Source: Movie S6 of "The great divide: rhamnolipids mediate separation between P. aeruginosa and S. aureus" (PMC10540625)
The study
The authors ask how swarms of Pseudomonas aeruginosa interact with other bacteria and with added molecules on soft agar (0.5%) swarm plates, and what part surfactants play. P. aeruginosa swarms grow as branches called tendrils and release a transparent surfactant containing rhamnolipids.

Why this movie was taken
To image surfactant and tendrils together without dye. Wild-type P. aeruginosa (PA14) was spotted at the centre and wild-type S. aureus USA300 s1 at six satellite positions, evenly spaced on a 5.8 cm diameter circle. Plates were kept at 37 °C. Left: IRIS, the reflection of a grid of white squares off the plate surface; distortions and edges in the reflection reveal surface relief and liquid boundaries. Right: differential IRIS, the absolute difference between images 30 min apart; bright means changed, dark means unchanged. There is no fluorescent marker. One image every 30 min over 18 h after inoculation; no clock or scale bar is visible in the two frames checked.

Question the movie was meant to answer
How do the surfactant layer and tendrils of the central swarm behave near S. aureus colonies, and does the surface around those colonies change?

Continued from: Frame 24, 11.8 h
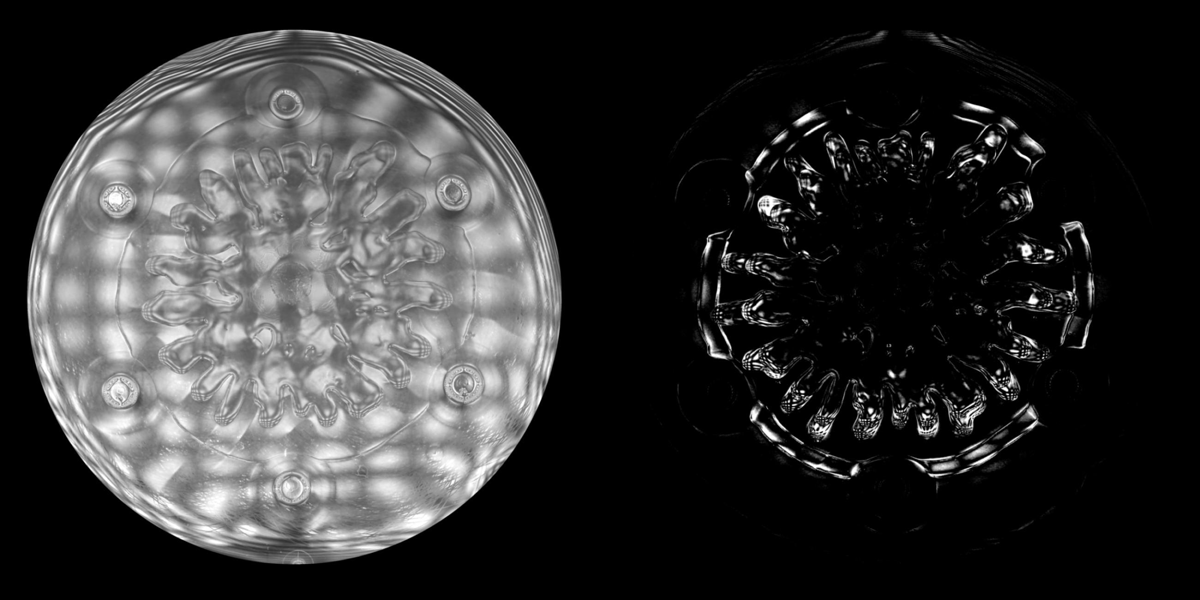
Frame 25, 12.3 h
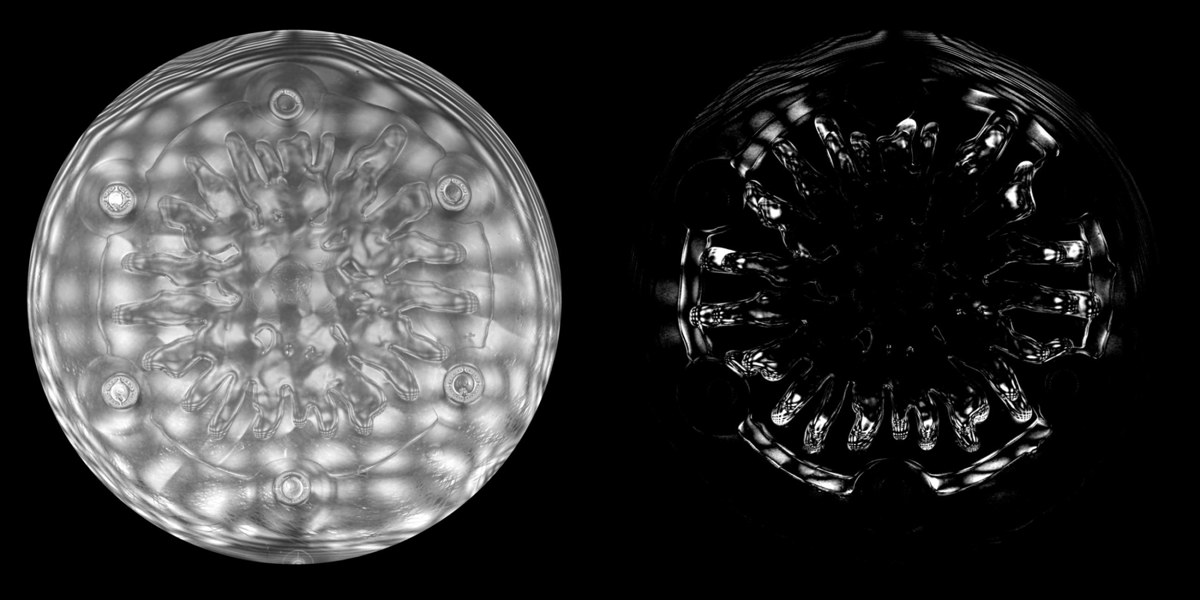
PA14 is now channelling its swarm through the gaps between *S. aureus* colonies. Tendrils facing the left and right gaps advance about 4-4.5 mm, or 8-9 mm/h, while those facing the bottom colony make only about 3-4 mm/h. The surfactant film also spreads faster in those side gaps, gaining nearly 3 mm outward, yet its lead shrinks to about 2 mm. Cells and fluid are therefore catching the film they once trailed, perhaps because outward flow is strongest where the film can still spread.

Beside the colonies, the film edge bends sharply at the ring outline and continues inside it as a faint line, now about 4 mm from most colony centres on the swarm side. The far sides of the rings, not yet reached by the film, still lie at 6-7 mm. Each zone is thus squeezed on one side only, which ties the retreat to contact with PA14's film. Two surfactant films pressing on each other fit best; the movie does not identify what *S. aureus* secretes.

Tips have also come within 1-2 mm of the visible edges of the top, upper-right and both lower side colonies. The upper-right one has flattened into a broad head, the first hint that cells are being turned aside. This could follow redirected fluid; it does not require PA14 to sense *S. aureus*.

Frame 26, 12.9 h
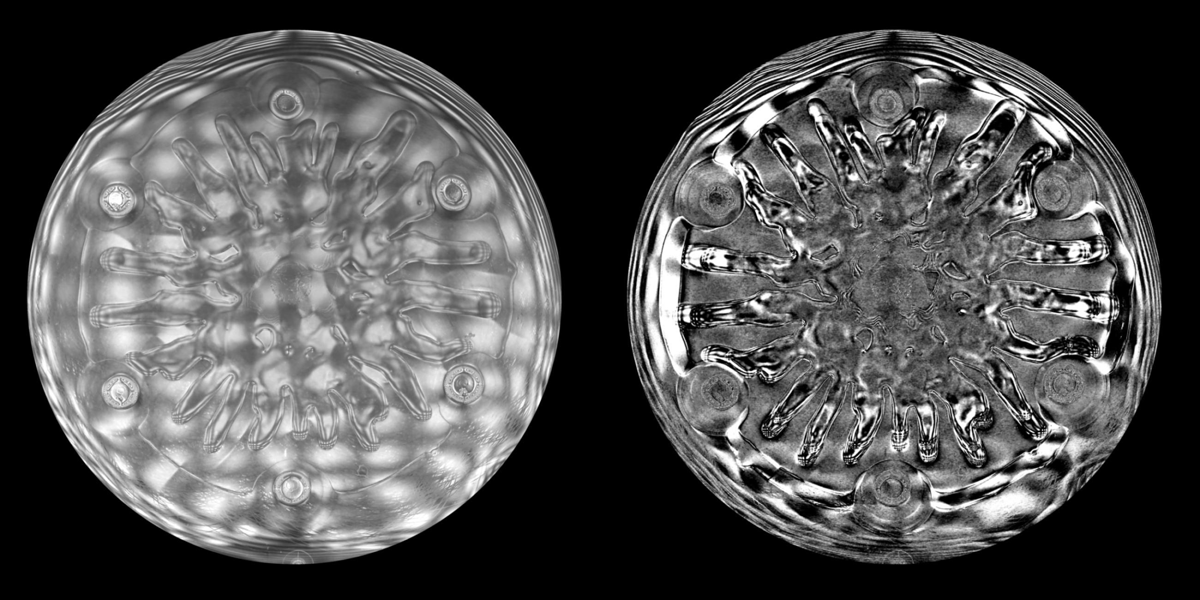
PA14 tendrils are now steering around the *S. aureus* colonies, and some split as they do so. At the upper-right and lower-left colonies, a head-on tip has broadened and divides into two arms, one on each side; at the other side colonies and the top, tips bend and run along the zone toward open agar. In the left and right gaps, tips advance about 3.5 mm (7 mm/h) and the film about 3 mm, so its lead falls to roughly 1-2 mm; tips facing the bottom colony gain only about 2 mm.

The turn happens close to the colonies. Deflected tendrils pass about 3.5-4.5 mm from the colony centres, only 1-2 mm from the colonies' own edges and well inside the outline the rings had before the film arrived. Cells therefore follow the displaced film boundary rather than the original ring. This fits tendrils carried by fluid that has nowhere to go inward, where phenol-soluble modulins have probably flattened the surface-tension gradient. A diffusible cue acting at short range could also turn them.

The grey swarm centre in the differential comes from a change in overall brightness between images and need not mean renewed activity.

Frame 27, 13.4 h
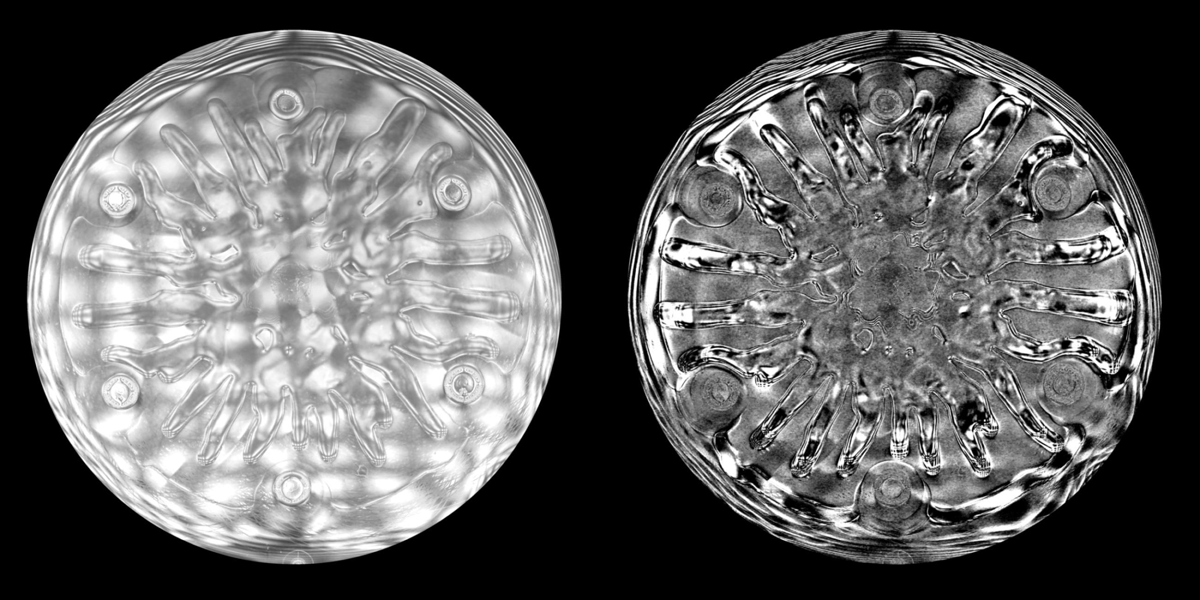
PA14 tendrils steered aside by *S. aureus* are not stalling; they keep running around the zones toward open agar. Beside the two left-hand colonies, the deflected tips travel roughly 3.5 mm, about 7 mm/h, at least as fast as the straight tendrils in the left gap (about 2.5 mm). This argues against a diffusible inhibitor simply slowing PA14, even within 1-2 mm of the colony edge, and favours redirected fluid flow, although a repellent cue remains possible. The split tendrils at the upper-right and lower-left colonies now have clearly separate arms, the larger running around the far flank and a shorter one staying on the swarm side. Tips facing the bottom colony gain only about 1-2 mm, so a head-on approach probably leaves them little outward flow to follow.

In the left gap, the surfactant film gains about 3 mm, keeping just ahead of the cells with a lead of roughly 2 mm. The film has passed the flanking colonies and its edge bends back to meet their outer rings. There the rings still stand near 6-7 mm from the colony, while on the swarm side the boundary has settled at about 4 mm. The zone resists more as it is compressed, as a confined surfactant film would.

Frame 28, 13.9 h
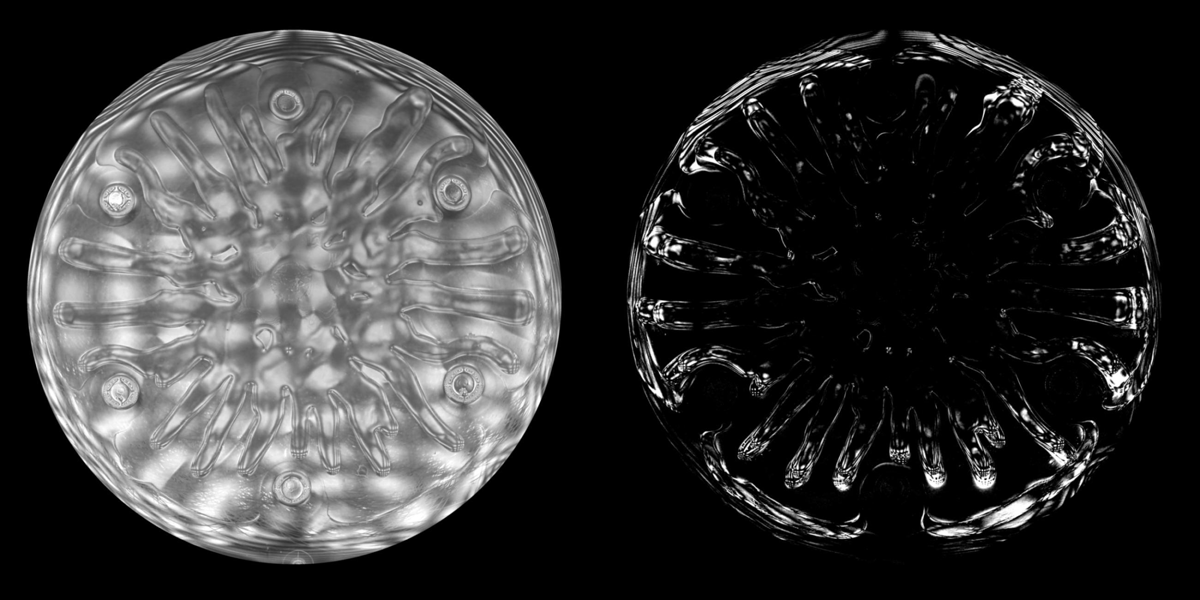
PA14 is extending along and around the *S. aureus* zones, while its surfactant film is running out of open agar. In the side gaps, tips advance about 2-3 mm (4-6 mm/h) and the film edge merges with relief at the plate margin, so its lead can no longer be measured reliably. Tendrils beside the upper-right and lower-left colonies arc around them toward the plate edge, with a second, shorter arm of each lying on the swarm side, supporting lasting steering.

At the bottom, tips gain only about 1-2 mm. The most central one is already inside the former ring, about 5 mm from the colony centre, while its neighbours continue past on either side. Farther out, the film closes in from both flanks, leaving an untouched gap behind the colony. Such a shadow fits slowed outward flow with sideways spreading around it.

A faint arc facing the swarm at the bottom marks the displaced boundary, now about 4 mm from the colony centre. Its slow retreat ahead of the tip fits *S. aureus* fluid being compressed rather than a fixed raised rim. The swarm centre stays quiet.

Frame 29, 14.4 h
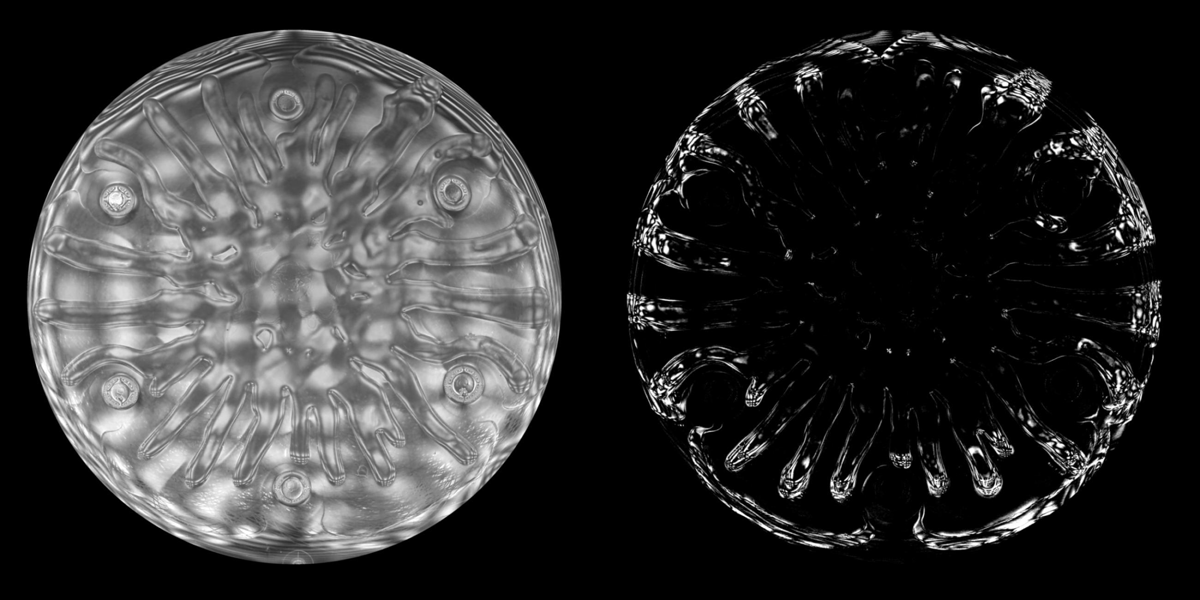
PA14's surfactant film is closing around the *S. aureus* zones from behind, while its tendrils run out of agar. Behind the top, upper-left and lower-right colonies the two film fronts are now only about 3-5 mm apart, and the differential shows them meeting in small cusps; at the upper right they have practically met. At the bottom, a gap of about 8 mm stays open. Until the film arrives, the far side of each ring keeps its full 6-7 mm radius, so the swarm-side retreat has not spread through the whole zone. The boundary holds the film off from either direction of approach, which fits a surfactant film surrounding the colony on all sides.

Side-gap tips slow to about 2-2.5 mm (4-5 mm/h) as they near the plate margin, probably limited by the wall. Deflected tendrils curl farther behind the side colonies. The central bottom tip gains only about half a millimetre while its neighbours add nearly 2 mm; it is now little more than 1 mm from the colony's own edge, so the fluid ahead of it is probably hard to displace.

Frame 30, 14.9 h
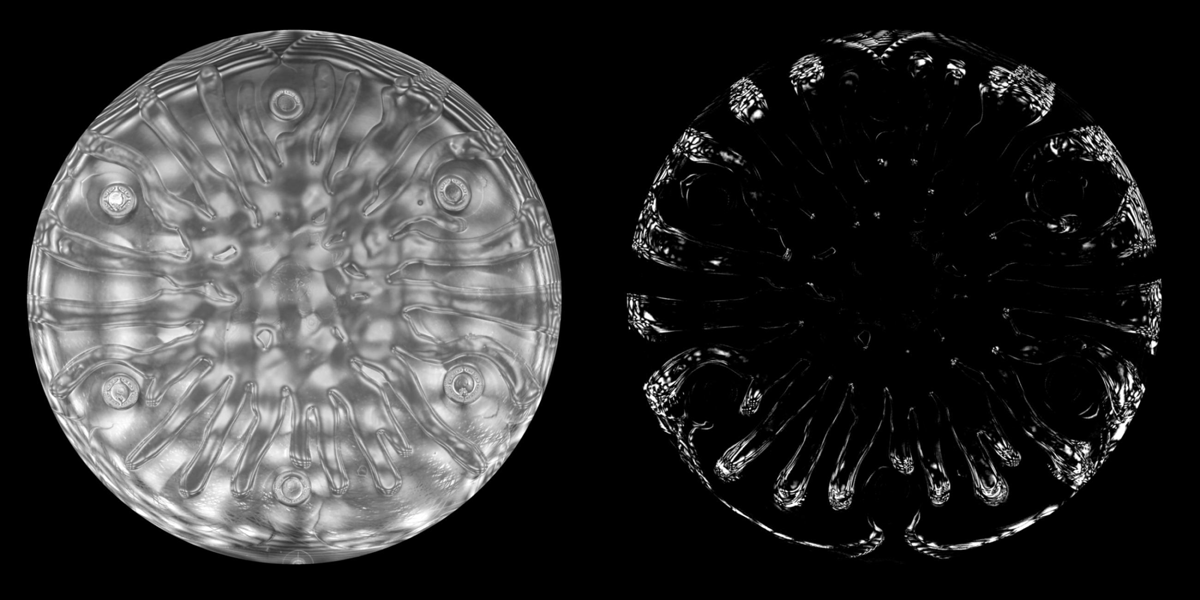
PA14's swarm is running out of agar, so its tendrils broaden along the plate margin while its surfactant film seals most *S. aureus* zones from behind. The tendril running below the lower-right colony has reached the margin, where its blunt head widens and bulges sideways behind the colony. Fluid and cells probably still arrive from behind and spill sideways once the tip is blocked.

Behind the top, upper-left and lower-right colonies the fronts have joined in cusps about 6 mm from the colony, and the differential shows these rounding into arcs that pull inward. Surface tension would smooth the joined fronts this way, but the inward movement also shows that the far side of the zone yields once the film encloses it. At the bottom, the open gap shrinks from about 8 to 6 mm.

The central bottom tip gains less than 1 mm and its neighbours nearly 2 mm. It now lies within 1 mm of the colony's visible edge, well inside the former ring, with the displaced boundary squeezed to a thin strip in front of it.

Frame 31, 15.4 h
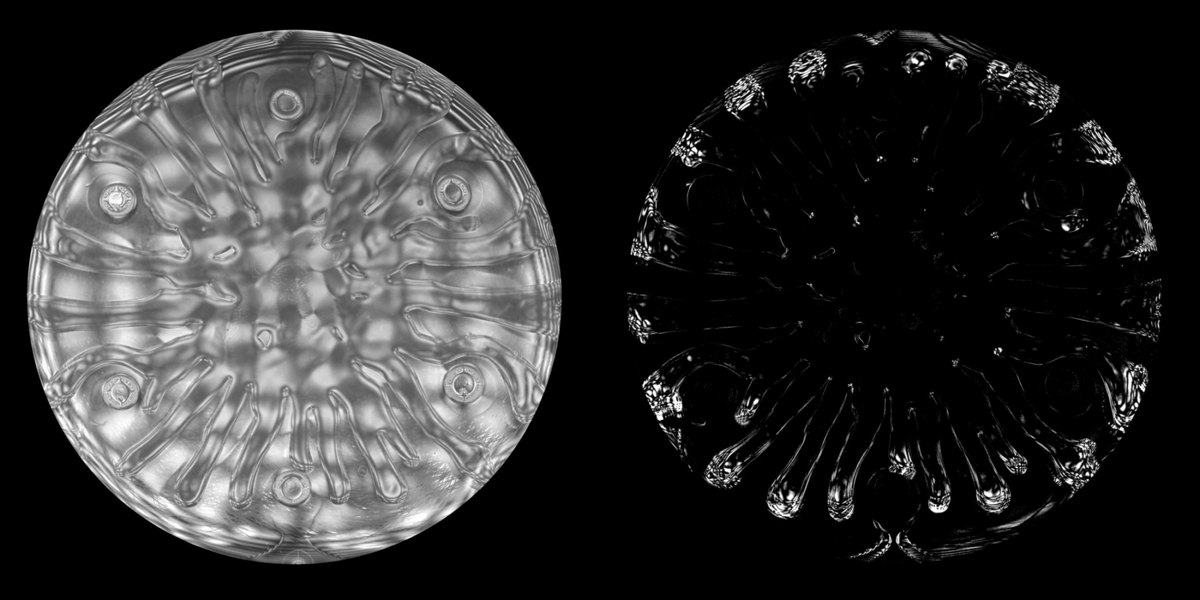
PA14's surfactant film has nearly sealed the last open agar behind the bottom *S. aureus* colony: the gap between its two fronts shrinks from about 6 mm to under 4 mm. Where the film has already closed, the zone is shrinking. The joined arcs behind the top, upper-left and lower-right colonies have moved inward by roughly 0.5-1 mm, to about 5 mm from the colony centres. *S. aureus* fluid is probably being compressed, thinned or drawn back into the agar, since it can no longer spread into open surface.

Tendrils converge there too. The one curling around the lower-right colony's far side and the broadening head of the one below it lie about 5 mm apart, feeding fluid and cells along the wall. Their supply evidently continues although open agar is scarce; side-gap tendrils at the margin have largely quieted.

The central bottom tip gains less than 1 mm and flattens sideways as it reaches the edge of the colony itself, while its neighbours add 1-2 mm. Head-on, PA14 therefore crosses the whole former zone and is stopped only at, or within a fraction of a millimetre of, the colony.

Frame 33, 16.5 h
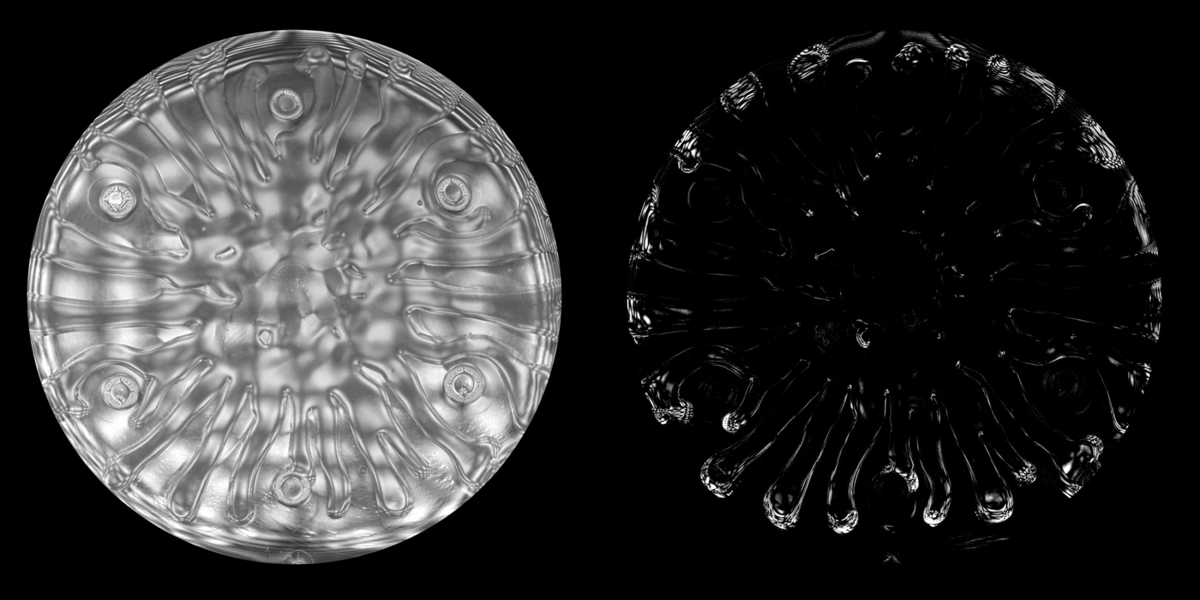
PA14's surfactant film has closed the last open agar behind the bottom *S. aureus* colony. Its two fronts met first, then the join retreated toward the wall, leaving only a small cusp there. Around the colonies sealed earlier, the far-side boundary keeps drifting inward, to about 4.5-5 mm from the centre, so enclosed zones go on shrinking slowly rather than standing still.

The central bottom tip now splits against the colony itself: it flattened across the colony's edge, then developed an arm on each side, the larger pushing down the flank. Incoming cells and fluid have probably been forced sideways because they cannot climb onto the dense colony. This repeats, closer in, the splitting seen earlier at the upper-right and lower-left colonies.

Neighbouring bottom tendrils gain about 2 mm in an hour, slower than before, perhaps as little open surface remains ahead. Tendrils behind the lower-right colony close to about 3-4 mm apart without fusing, and the two arms around the lower-left colony also converge behind it. Most other margin tips are quieting, so the swarm is approaching the limit of its plate rather than losing activity everywhere.

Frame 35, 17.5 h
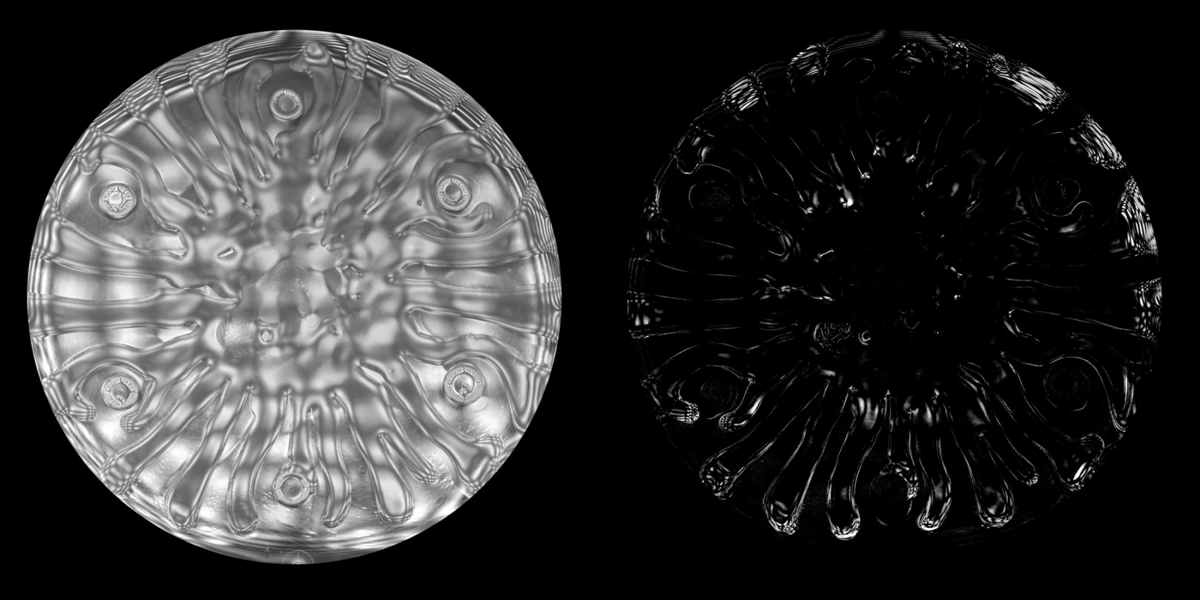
PA14's swarm is slowing as it fills the plate, while the zones around *S. aureus* continue to shrink inside the enclosing film. The bottom tendrils, the last with open agar ahead, gain only about 1 mm in the hour, roughly half their earlier pace. The cusp behind the bottom colony drops out of the differential by 17.0 h, so the joined film fronts have probably finished merging and settled.

At the bottom colony, the split central tip still works its way along the colony's flank without overrunning it. The hooked arm below the upper-right colony nearly stops, its bright tip fading to a thin outline. The two arms around the lower-left colony edge closer, again without visible fusion.

Tendril flanks and roots now show more differential signal. Fluid may be redistributing behind blocked tips, although higher display contrast could contribute. The margin also stays active, perhaps as liquid collects there. A boundary that yields over hours yet still turns tendrils aside fits phenol-soluble modulins weakening the surface-tension gradient; the movie cannot rule out water drawn from the agar or a cue sensed by PA14.

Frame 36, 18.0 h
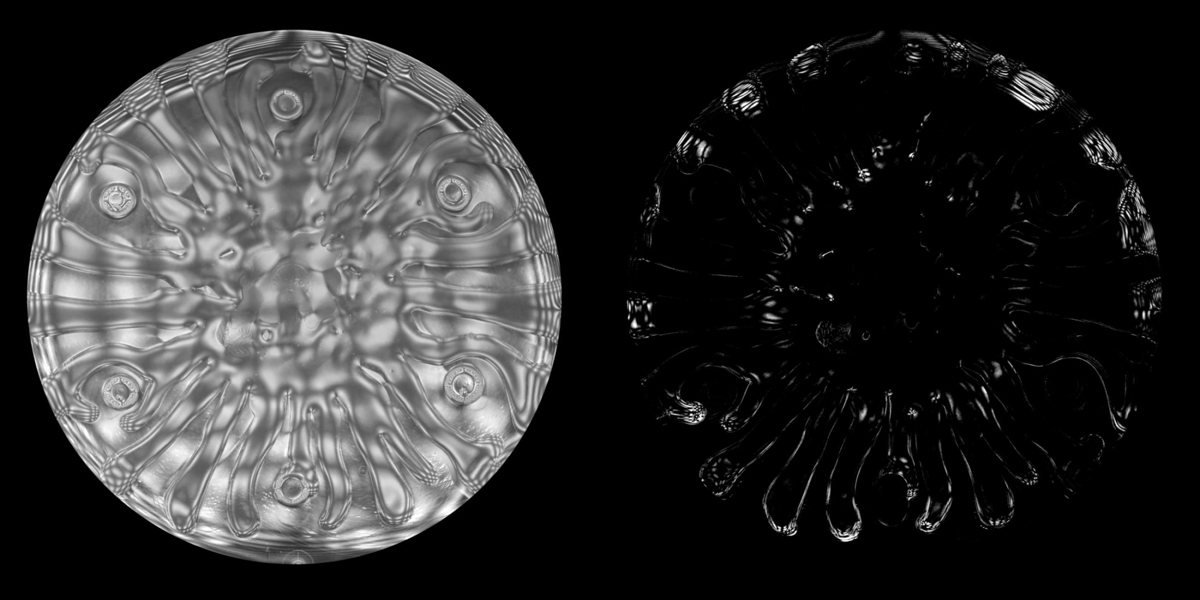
PA14's swarm is close to standstill, with the last advance confined to the bottom tendrils, which gain roughly half a millimetre, and the lower-left arms curling behind their *S. aureus* colony. The hooked arm below the upper-right colony hardly moves, and the split central tip stays pressed against the bottom colony's edge.

Around much of the wall, the differential signal is gathered into patches at tendril ends. Blocked tendrils therefore probably still deliver some fluid and cells, which pool there, so loss of open agar explains the slowdown better than general exhaustion. Signal along the upper and side flanks has weakened, so the flank activity I noted earlier was not a lasting plate-wide change.

No tendril overruns a colony, but none of the zones kept its original size. At the side colonies the enclosed boundary ends near 4 mm from the centre, down from 6-7 mm, and tendrils lie inside the former rings at all of them and at the bottom and top. Slowing, steering, compression and splitting all point to a yielding flow boundary around *S. aureus*. Phenol-soluble modulins are a plausible cause; testing mutants lacking them, and measuring surface height, would separate this from water movement or sensing.

